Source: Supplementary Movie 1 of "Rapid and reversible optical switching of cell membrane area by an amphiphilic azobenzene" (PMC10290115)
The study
The authors made a small amphiphilic azobenzene photoswitch, Azo-SO3H, and test how it interacts with the plasma membrane of living mammalian cells under different illumination. UV light (365 nm) converts its resting E-isomer to the Z-isomer; visible light (490 nm) converts it back. Red blood cells are the main test cell because their shape is sensitive to small changes in surface-to-volume ratio.

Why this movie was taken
It is the basic observation of free-floating human red blood cells, from a finger prick of a healthy donor, in medium with Azo-SO3H (typically 1.0 mM in DMEM). Cells were filmed after settling. The single panel is a greyscale, apparently transmitted-light view with no fluorescent marker. Text at top left gives the illumination state: the first frame reads "initial" and the last "100% vis"; the percentage is light intensity. Scale bar 9 µm. There are 382 frames; no clock is printed and the frame interval is not stated.

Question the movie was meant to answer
Does illumination affect the appearance of red blood cells exposed to the photoswitch, and if so how, how quickly, and equally in all cells?

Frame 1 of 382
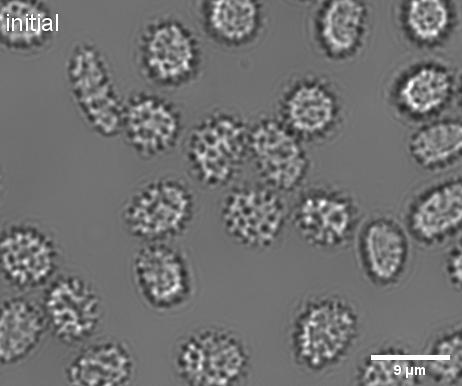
Human red blood cells lie settled in medium containing Azo-SO3H, and nearly all are crenated echinocytes rather than smooth biconcave discs. A red cell has no nucleus or internal organelles, so its shape depends on its volume, the area of each bilayer leaflet, and the spectrin-actin network anchored beneath the membrane. The normal disc carries surplus area for its volume, and a small excess of outer-leaflet over inner-leaflet area is known to buckle the membrane into spicules, whose size the elastic spectrin network helps set.

Here short projections fringe most outlines and stud the faces as a dense mottling, on bodies roughly 6 to 7 µm across. Azo-SO3H, an anionic amphiphile, has probably inserted mainly into the outer leaflet in its resting E form and expanded it; anionic amphipaths are known crenators (PMC6474605). Contact with glass, ageing or medium conditions can also crenate cells, and no photoswitch-free cells are shown here for comparison.

The response is uneven: some cells are round and densely spiculated, while a few ovals have smoother rims and one elongated cell is probably tilted or seen edge-on. The experiment will test whether switching the embedded molecule to its bulkier, more polar Z form changes the membrane area, and with it this shape, and whether visible light reverses that.

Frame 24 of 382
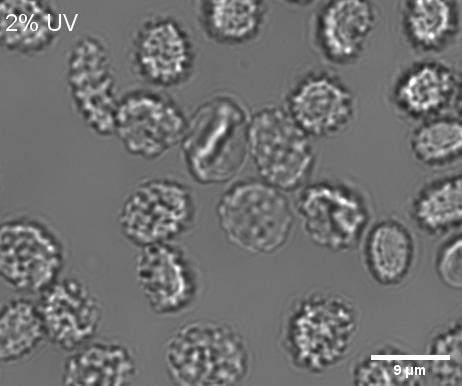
Under 2% UV, some red cells rapidly lose their crenation and spread, moving from echinocyte toward disc or cup shape. They stay spiculated for the first stretch of labelled illumination, then change markedly between frames 21 and 24. In the central cluster, one cell becomes smooth-rimmed with a long slit-like trough, probably a stomatocyte-like cup or fold, while its lower neighbour flattens to faint bumps and widens from roughly 6 to 7 µm.

The likely cause is E-to-Z switching: the more polar Z form probably sits less deeply in the outer leaflet or partly leaves it, relieving the excess area that favoured spicules. The wider footprint can come from spicule membrane spreading back into the cell body and need not mean net area gain. Swelling could also smooth cells, but the trough argues against simple sphering.

Many others, including the elongated cell and the small oval, remain largely crenated or little changed, so cells differ in sensitivity or timing. The delay after the label says little about the membrane: cells jump between frames 11 and 12 and then jitter about a third as much per frame as before until 20, so recording is interrupted and probably resumes at a finer interval.

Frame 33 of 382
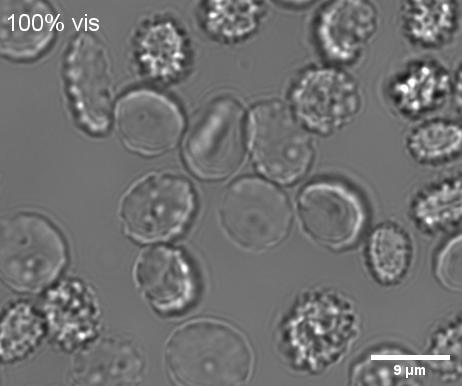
Smoothing spreads through much of the population under continued 2% UV, mostly between frames 24 and 29, so the cells that changed first were early responders. The cell beside the trough-bearing one loses its spicules by frame 27, while its folded neighbour on the opposite side opens into a smooth cup. The large cells at the bottom and left edge become broad and smooth, and the elongated cell, earlier seemingly resistant, then loses most of its bumps. This fits the outer leaflet losing its excess area as Z isomer accumulates, letting the spectrin network pull the spicules flat. Isolated spots left on several faces are probably the last bumps or small dimples.

Other cells respond only partly: one upper-cluster echinocyte widens from about 7 to 8 µm but keeps its bumps. Several along the right side stay densely spiculated, even near smooth cells, suggesting differences in cell area, volume or dye uptake. The label turns to visible light at frame 32, but the cells carry on without any reversal and the field shows no added light, so reversibility cannot yet be judged.

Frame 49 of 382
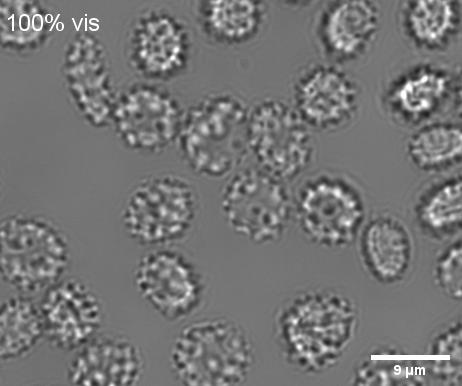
The smoothed red cells now re-crenate under visible light, so the UV response is reversible. The field brightens only from frame 44 to 46, marking when visible light really reaches the cells, about 12 frames after the label. The first bumps appear at 45 to 46 and spicules cover the cells by 49, so the membrane buckles almost as soon as the light arrives. Visible light probably returns the photoswitch to its E form, which re-expands the outer leaflet against the spectrin network.

Spicules draw membrane from the cell body, so footprints shrink: the broad cell at the bottom goes from about 9 to 8 µm, and the upper-cluster echinocyte from about 8 to 6.5 µm. That echinocyte had kept flattening until frame 44, as expected if visible light had not yet reached it.

Recovery is more synchronous than smoothing was, as strong light would drive most cells together. The trough and cup partly persist as spicules form over them. Cells that never smoothed remain spiculated, and the rapid reversal argues against lysis or lasting damage.

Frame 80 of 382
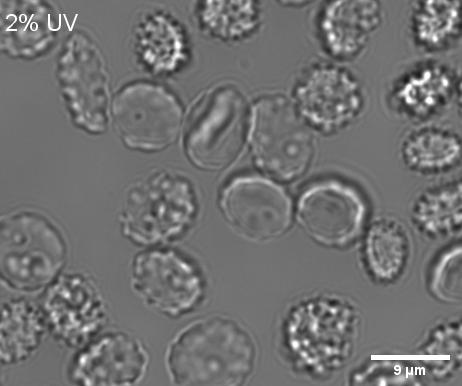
The red cells complete their recovery under visible light, then smooth again under a second 2% UV exposure, so the shape change is repeatable. Crenation first deepens: spicules sharpen by frame 59 and footprints keep shrinking, consistent with E isomer still rebuilding outer-leaflet area. The UV label appears at 60, but the added visible light fades from the field only at 68 to 69, so cells that stay spiculated until then are still under visible light. The cluster begins to soften at frames 74 to 75, and most of the flattening falls between 75 and 80, when the bottom cell spreads from about 7 to 9 µm. The 2% UV is too dim to see arriving, so the true delay is unknown and gives no evidence for a membrane threshold.

Largely the same cells respond: the central cluster smooths, its upper echinocyte widens but keeps its bumps, and most right-side cells remain crenated. Sensitivity is therefore probably a stable property of each cell. The trough, still traceable beneath the spicules, reopens in the same place and orientation, suggesting that the spectrin network or residual curvature preserves a shape memory.

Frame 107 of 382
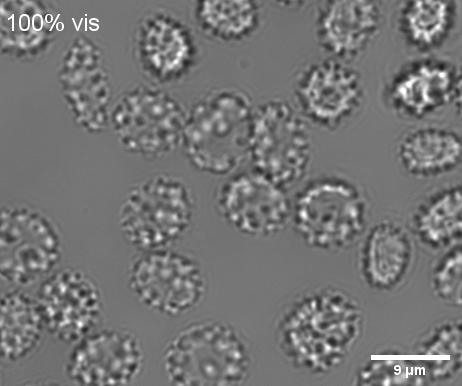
The red cells finish a second smoothing and then re-crenate, completing a second reversible cycle. Under continued UV, slower responders catch up: the pair below the elongated cell loses most of its bumps, and the upper-cluster echinocyte flattens gradually to a nearly smooth face. That cell is therefore a slow responder, rather than one that simply keeps its bumps as I wrote earlier.

The label turns to visible light at frame 90, but the field brightens only from 102 to 104. Cells stay smooth until then, bead at their rims by 103 and are spiculated by 107, when the upper echinocyte has shrunk from about 8 to 6.5 µm. Buckling again starts within a frame or two of the light itself, so returning E isomer needs no long build-up before the membrane responds.

The trough becomes shallower before spicules appear and is hard to trace at 107, when bright bumps crowd one side of that cell and leave the other bare. This weakens the case for a fixed shape memory, while the neighbouring cup keeps part of its raised rim. Most right-side cells remain crenated throughout, so insensitivity persists.

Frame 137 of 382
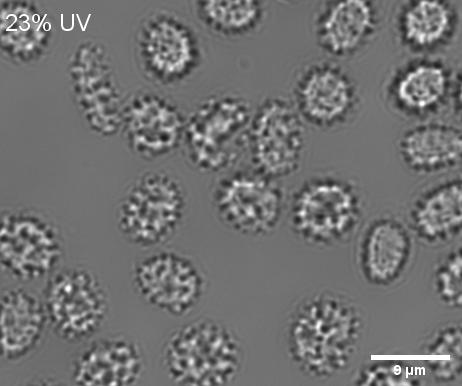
The red cells deepen their crenation under visible light and hold it up to the stronger, 23% UV step. Most of the change comes early: between frames 107 and 112 bumps darken and crowd, then a slower tightening shrinks footprints, with the bottom cell going from about 8 to 7 µm. This fits E isomer still accumulating in the outer leaflet and drawing more membrane into spicules.

The trough-bearing cell, hard to trace at frame 107, creases again along its old diagonal by 109 to 112 and holds the groove through 137. Outer-leaflet expansion alone favours outward bumps, so an inward fold that returns to the same line probably reflects uneven tension in the spectrin network, and I discounted shape memory too readily.

Some right-side cells also tighten into rounder, evenly spiculated bodies, so I overstated their insensitivity: they respond, but without smoothing.

UV is labelled from frame 128, yet the field keeps its visible-light brightness until 136 and drops only at 137. The cells have therefore remained crenated under visible light, and nothing can yet be said about how fast 23% UV acts.

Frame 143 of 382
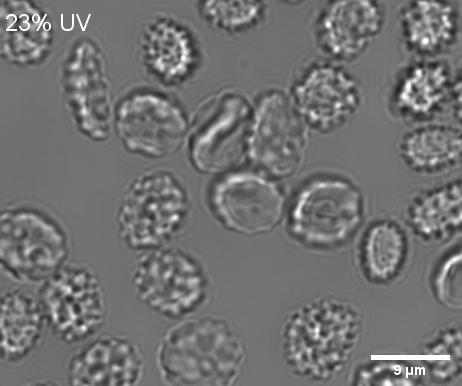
The red cells smooth abruptly under 23% UV, in fewer frames than at 2%. They stay crenated through frames 137 to 140, when neither light brightens the field, so E-form crenation holds without visible light. The field begins to brighten at 141, by 142 the central-cluster cells have lost most spicules, and by 143 several have smooth rims, against about four or five frames at 2%. Shape thus follows the light within a frame or two, as expected if stronger UV makes Z isomer quickly and depletes the outer leaflet's excess area. There is no sign of a long threshold-like lag.

The groove opens into a deep slit along the same line, supporting shape memory, while its lower neighbour forms a cup. The bottom cell spreads from about 7 to 8.5 µm, keeping faint mottling.

A right-edge cell becomes a smooth cup, and the spiculated cell beside the cluster widens from about 6 to 7 µm yet keeps its spicules. The small oval barely changes, so sensitivity still differs between cells.

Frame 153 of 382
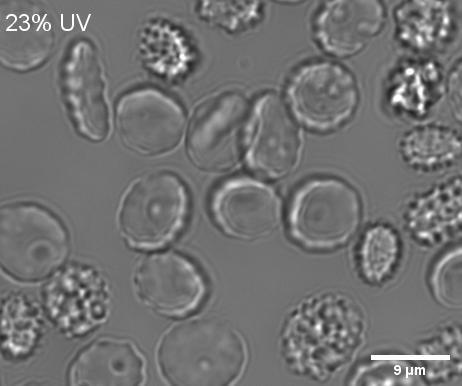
Under sustained 23% UV the red cells finish smoothing: a fast phase to about frame 145 clears most remaining spicules, then slower relaxation follows. The bottom cell loses its mottling by 145, while the pair below the elongated cell sheds its bumps gradually through 153. The spiculated cell beside the cluster widens from about 7.5 to 8 µm and keeps only a few bumps, so it was slow to respond rather than resistant, as my last note implied. The two phases probably reflect rapid Z-isomer formation, then slower amphiphile redistribution and relaxation of the spectrin network.

The slit fades to a shallow groove, and most responders end as discs or shallow cups, suggesting that the leaflets approach balance without a strong inner-leaflet excess. Single round spots on some faces may be residual dimples.

The small oval and several right-side cells remain spiculated, and one becomes more coarsely crumpled. Stronger light has not abolished these differences, so cell area, volume or dye uptake probably limits those cells.

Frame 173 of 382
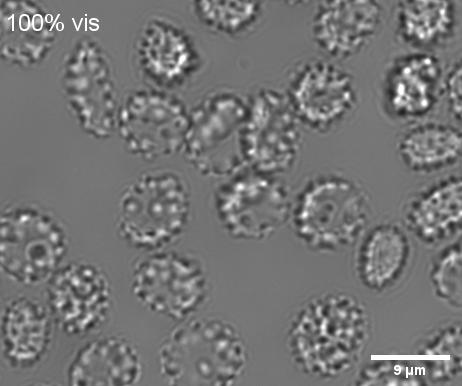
The red cells reverse a third time, so smoothing under stronger UV does no visible lasting harm. They keep relaxing slightly through about frame 164 despite the "vis" label at 156, because the UV glow leaves the field only at 165. From 165 to 167 neither light brightens it and the cells stay smooth, so Z-form shape persists briefly without UV and needs visible light to reverse. The field brightens from 168; rims bead by 169 to 170 while many faces stay fairly smooth, and by 173 spicules cover the faces too. The tightly curved rim is probably the easiest place for outer-leaflet area, rebuilding as E isomer returns, to buckle outward.

Footprints shrink again: the upper-cluster echinocyte goes from about 8 to 7 µm. The diagonal trough and the round spots on several faces stay in place as spicules form around them, supporting some local shape memory.

The coarsely crumpled right-side cell breaks into finer bumps, so it does respond, in its own way. The small oval instead looks smoother-rimmed and slightly wider, perhaps because it tilted.

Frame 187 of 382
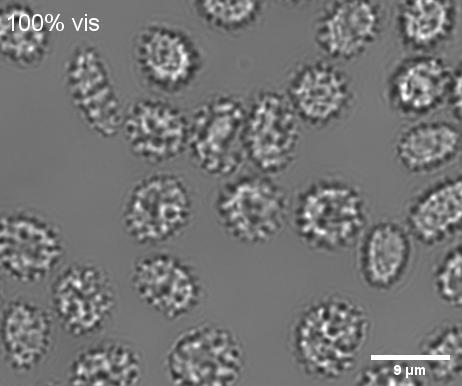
The red cells deepen their crenation under continued visible light, moving from sparse bumps to dense, finer spicules. Most of the change comes by about frame 178, when spicules cover the bare lower part of the trough-bearing cell. Slower crowding and tightening follow to 187, and the bottom cell shrinks from about 8.5 to 7.5 µm. E isomer probably keeps rebuilding outer-leaflet area, so the membrane divides into more, smaller spicules while the spectrin network resists larger bulges. As footprints shrink, small gaps open within the central cluster, so its contacts look more like crowding than firm adhesion.

The large round spot on the left-edge cell is lost among spicules by about 180, weakening the shape memory I inferred from such spots; the trough narrows but stays traceable. The crumpled right-side cell does the opposite of its neighbours, rounding and widening slightly as its folds become finer bumps. The small oval hardly changes.

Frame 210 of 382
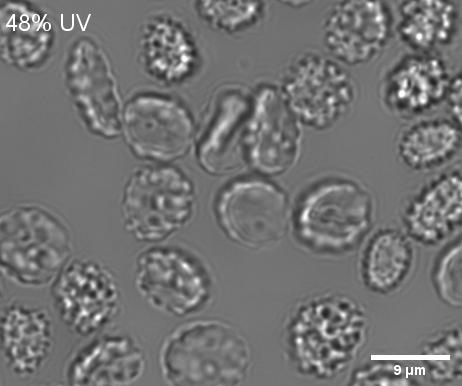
The red cells smooth for a fourth time, now under 48% UV, after their crenation had levelled off, with almost no further change from frame 187 to 199. UV is labelled from 196, but visible light leaves the field only at 200, where cells also jump in position, so some recording is missing there. Cells stay spiculated through 203 with neither light visible. The field then brightens gradually from 204 to 210, and the cells smooth alongside it: by 206 the trough-bearing cell loses most of its spicules and its groove sharpens while its lower neighbour only softens, and by 210 most of the central cluster is smooth and the bottom cell has spread from about 7.5 to 9 µm.

Z isomer has probably again relieved the outer leaflet's excess area. The slit returns along the groove that persisted through crenation, which favours local shape memory, probably held by the spectrin network or residual curvature.

The upper-cluster echinocyte widens by about 1 µm but is still bumpy, as expected of a slow responder. The small oval and several right-side cells remain spiculated, so doubling the light does not remove cell differences. Because the light itself rises gradually, the movie does not show smoothing to be faster here than at 23%.

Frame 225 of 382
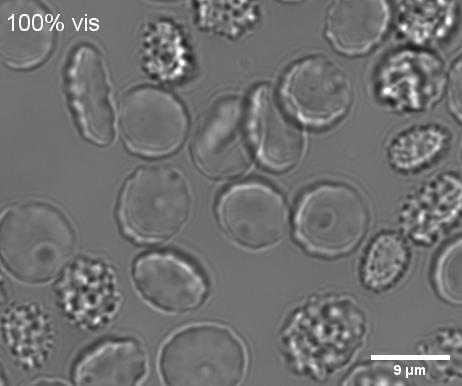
The red cells complete their fourth smoothing in the same two phases as at 23% UV. Between frames 210 and 213-215 most remaining bumps vanish from the pair below the elongated cell and from the left-edge cell, then relaxation slows. The upper-cluster echinocyte takes longest, becoming a shallow cup about 8 µm across with a few residual bumps by 225. Z isomer probably relieves outer-leaflet excess quickly, while the membrane and spectrin network settle more slowly.

The slit fades to a shallow groove again, and the left-edge cell's many bumps reduce to one round spot, possibly the one that crenation hid earlier, so I may have discounted its persistence too soon.

Partial responders also move: the crumpled right-side cell widens with coarser folds, and the large spiculated cell beside the bottom cell loosens and spreads from about 8 to 9 µm. The small ovals stay spiculated. Visible light is labelled from 222, but the UV glow stays until 224 and has only just gone at 225, so the cells have not yet been exposed to it and none has re-crenated.

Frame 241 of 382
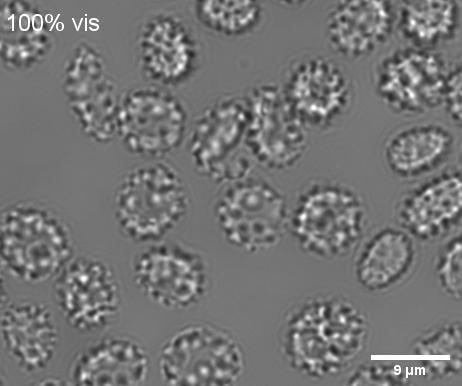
The red cells re-crenate for a fourth time as visible light probably restores E isomer and outer-leaflet area. They stay smooth from frame 225 to 228 with neither light visible, so Z-form shape again holds in the absence of UV. The field brightens from 229 to 235 and shape follows: slight rim roughening by 233, beaded rims by 236 and spicules across the faces by 241. Frames up to 233 are probably more closely spaced, since cells jitter far less between them, so this slow-looking start is not a longer lag.

The order is informative: the upper-cluster echinocyte, last to smooth, is densely spiculated by 236, shrinking by about 1 µm or more by 241, while the broad bottom cell is still mostly smooth at 236. A cell slow one way and fast the other probably sits closer to the buckling threshold, rather than simply exchanging photoswitch slowly.

The diagonal groove and the left-edge cell's round spot remain traceable among new spicules, favouring local shape memory. The crumpled right-side cell again breaks into finer bumps.

Both small ovals instead become smoother-rimmed, so the tilt I suggested earlier is unlikely. Further outer-leaflet expansion may be making their spicules too fine to resolve, as in spheroechinocytes, though these cells stay oval.

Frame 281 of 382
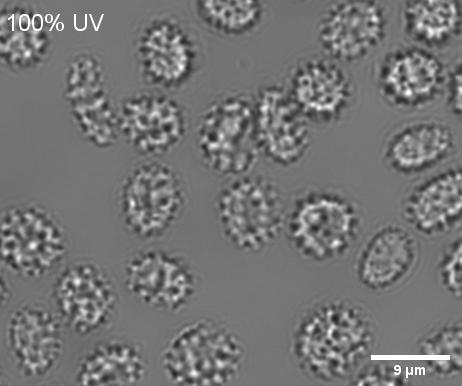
The red cells complete their fourth re-crenation, then settle into a near-steady echinocyte state. Most of the change comes by frame 248, when spicules spread over faces that were still partly bare. Slower crowding follows, and the upper-cluster echinocyte keeps little more than its established spicules. E isomer has probably returned close to its visible-light level, leaving the spectrin network to redistribute the buckled membrane into smaller bumps. Footprints tighten: the cell just below the elongated one goes from about 7 to 6 µm, the bottom cell from about 8 to 7.5 µm.

New spicules hide the round spots on the lower central and left-edge cells, so these spots are not traceable through full crenation. The diagonal trough becomes broader and less distinct but stays traceable. The crumpled right-side cell rounds into an evenly spiculated body.

The label reads 100% UV from frame 279, yet the field keeps its visible-light brightness through 281, and no cell has smoothed. The cells are therefore still in visible light. The small ovals look slightly bumpier at the rim, but this precedes any sign of UV and is more likely a small tilt.

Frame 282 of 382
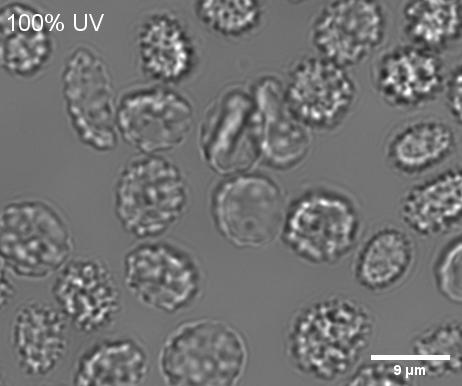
The red cells are caught already smoothing under 100% UV at frame 282, but the apparent single-step change is not their real speed. Between 281 and 282 the brief dim interval seen at earlier switches is absent, cells shift several times farther than in an ordinary step, and the field is already partway to UV brightness, so part of the transition was not recorded. In that gap three central-cluster cells lose nearly all spicules, the lower one becoming a thin-rimmed disc that spreads from about 6 to 7 µm, while a right-edge cell opens into a smooth cup. Z isomer has probably relieved the outer leaflet's excess area again, but how fast cannot be read here.

The diagonal trough returns as a deep slit along its old line, strengthening local shape memory. A single round spot appears on the lower cluster cell, so such spots may be hidden by spicules rather than erased.

Other cells are only partway: the upper-cluster echinocyte widens by about 1 µm but stays bumpy, and the elongated cell fills out its waist. The small ovals and several right-side cells remain spiculated.

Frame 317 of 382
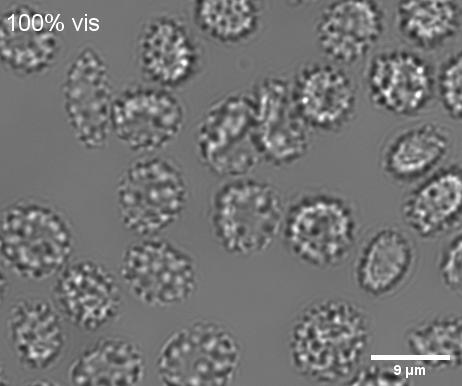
The red cells finish smoothing under 100% UV and then re-crenate under visible light, completing a fifth cycle. Slower cells need until about frames 294-299: the elongated cell loses its residual bumps, the upper-cluster echinocyte opens into a cup about 8 µm wide, and a cell at the upper right edge also smooths. Frames to about 290 are probably more closely spaced, with little jitter between them, and UV is still rising until 289, so part of this tail is the light itself; what continues afterwards probably reflects amphiphile redistribution and spectrin relaxation.

Visible light is labelled from 297, but the UV glow lasts through 305, so the cells stay smooth. They also stay smooth from 306 to 308 with neither light visible. The field brightens from 309 to 311, rims bead by 310-311, and by 317 spicules cover the faces as E isomer probably rebuilds outer-leaflet area. The upper-cluster echinocyte is again ahead, while the bottom cell is still mostly smooth at 311, supporting differing distances from buckling.

The trough stays traceable, but the left-edge dimples fade among spicules. The crumpled right-side cell coarsens under UV, then breaks into finer bumps. Both small ovals again never flatten, so full intensity does not flatten every cell.

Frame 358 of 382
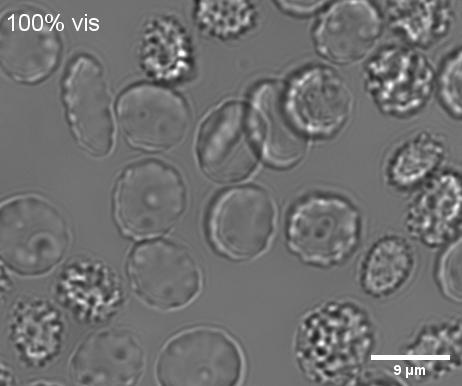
The red cells smooth for a sixth time, so five earlier cycles have not visibly exhausted the response. Crenation first tightens under visible light, which persists through frame 335 despite the UV label at 327. After one dim frame, UV brightens the field from 337 to about 341, and the trough-bearing cell and its lower neighbour, again the earliest responders, ease at 337. With no break in recording, full-intensity smoothing takes about two to four frames for the leading cells, no clear gain over 23%, and slower cells lag behind the light. By 344 most of the cluster is smooth, and the upper-cluster echinocyte has become a rough-faced cup, widening by about 1 µm. The spiculated cell beside the cluster clears most of its face more slowly, by 358. Z isomer probably again relieves the outer leaflet's excess area, with slower membrane relaxation following.

The trough and a large round spot on the left-edge cell return, supporting features hidden rather than erased by spicules.

Both small ovals become bumpier under UV, and the crumpled right-side cell coarsens. I was wrong to treat the ovals as unrecruited: they probably step back from very fine spicules to coarser ones, starting too far along to flatten.

Visible light is labelled from 350, but the UV glow leaves the field only at 358, so re-crenation is not yet expected.

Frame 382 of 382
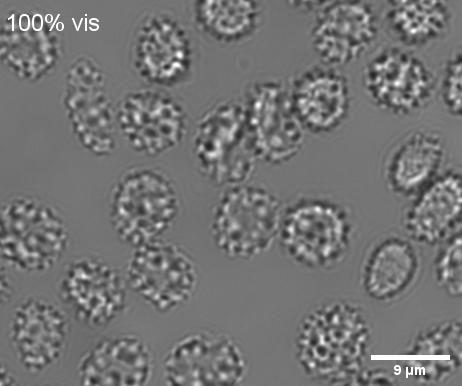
The red cells re-crenate for a sixth time and end the movie as echinocytes, so the direction of the response still reverses. They stay smooth to frame 360 with neither light visible; the field brightens from 361 to 364, rims begin to bead by 362, spicules cover most faces by 366, and slower crowding follows from about 370. Returning E isomer probably expands the outer leaflet quickly, after which the spectrin network settles the buckled membrane into finer bumps. The upper-cluster echinocyte, again ahead, shrinks by at least 1 µm, the bottom cell from about 9 to 8 µm.

The diagonal trough persists as a shortened groove, while the left-edge round spot disappears among spicules. As flat cells roughen, the lower small oval becomes smooth-rimmed, and the cell touching the upper oval develops finer bumps. This supports one shared shift along the echinocyte series from different starting points.

Illumination therefore switches shape reversibly but unequally, and shape follows the arriving light within a few frames rather than after the long lag the labels suggest. Without photoswitch-free cells, this movie alone cannot exclude direct light effects, and uneven frame timing limits any rate comparison.

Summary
Human red cells switch repeatedly between crenated echinocytes and smoother discs or cups. Azo-SO3H in its E form probably expands the outer leaflet, buckling the membrane into spicules against the spectrin network. UV makes Z isomer, which probably sits less deeply or leaves, so spicules flatten and footprints widen. Visible light restores E isomer and crenation.

Nearly all cells start crenated (frame 1). Under 2% UV they smooth at frames 21–33 and again from 74–80; under 23% at 142–153, 48% at 205–225 and 100% by 282–299. A sixth smoothing runs from 337. Visible light re-crenates them by frames 49, 107, 173, 241, 317 and 366. Spicules often bead the rim first, then spread over the faces and crowd.

The printed labels run ahead of the light. The field brightens with the light, roughly in proportion to UV intensity above 2%, and dates each real visible-light arrival about 7 to 13 frames after its label (for example label at 32, light at 44; label at 350, light at 361). Cells then respond within a few frames. The apparent lags are therefore no evidence for a slow threshold.

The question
The movie answers partly. Illumination clearly coincides with shape change: UV smooths many cells and visible light re-crenates them, six times (compare frames 24–33 with 49, 141 with 143, and 358 with 366). When neither light is seen, as at 137–140 or 358–360, cells briefly keep their shape, so visible light, not just loss of UV, drives reversal.

Responses are unequal. Central-cluster cells lead, the upper-cluster echinocyte smooths late, and small ovals never flatten.

Speed is only relative: leading cells smooth in about four or five frames at 2% UV and two to four at 23% and in the unbroken 100% run (337–340). The one-frame jump at 281–282 spans missing recording. Breaks also fall at 11–12, 199–200 and 224–225, and the frames just after each break are probably more closely spaced, so I cannot give seconds. This movie has no photoswitch-free or light-only control. In the paper's addition movie most cells are smooth discs at first, and those in focus about 40 s later are mostly crenated, which supports Azo-SO3H as the crenator but does not show its mechanism.

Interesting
1. Incomplete return. Crenated footprints recover well at first but drift wider later: the bottom cell is about 7 µm across at frames 1 and 137, 7.5 at 281 and 8 at 382, and the isolated spiculated cell beside it about 7, 7, 7.5 and 8 µm. Visible light may leave residual Z isomer, or cells may have lost dye or changed volume; the last recovery was also shorter. In the paper's aspirated cell the tongue inside the pipette also shortens under UV and lengthens under visible light, but never regains its initial length. Fairly sure of the difference, unsure of the cause. Test: measure isomer ratios and cell volume, then leave cells dark to recover.

2. Opposite-looking responses. Small ovals become bumpier under UV and smoother-rimmed under visible light in most cycles, while the upper-cluster echinocyte smooths late and re-crenates early. Cells probably start at different points on one echinocyte series. Moderately sure; tilt may contribute for the ovals. Test: density-fractionate cells by age, vary osmolarity and image in 3D.

3. Local shape memory. The diagonal trough reopens along the same line in every cycle, although it was hard to trace at frame 107. Spectrin or residual curvature may hold it. Fairly sure of recurrence, unsure of cause. Test: track membrane-bound beads and repeat after weakening spectrin links.

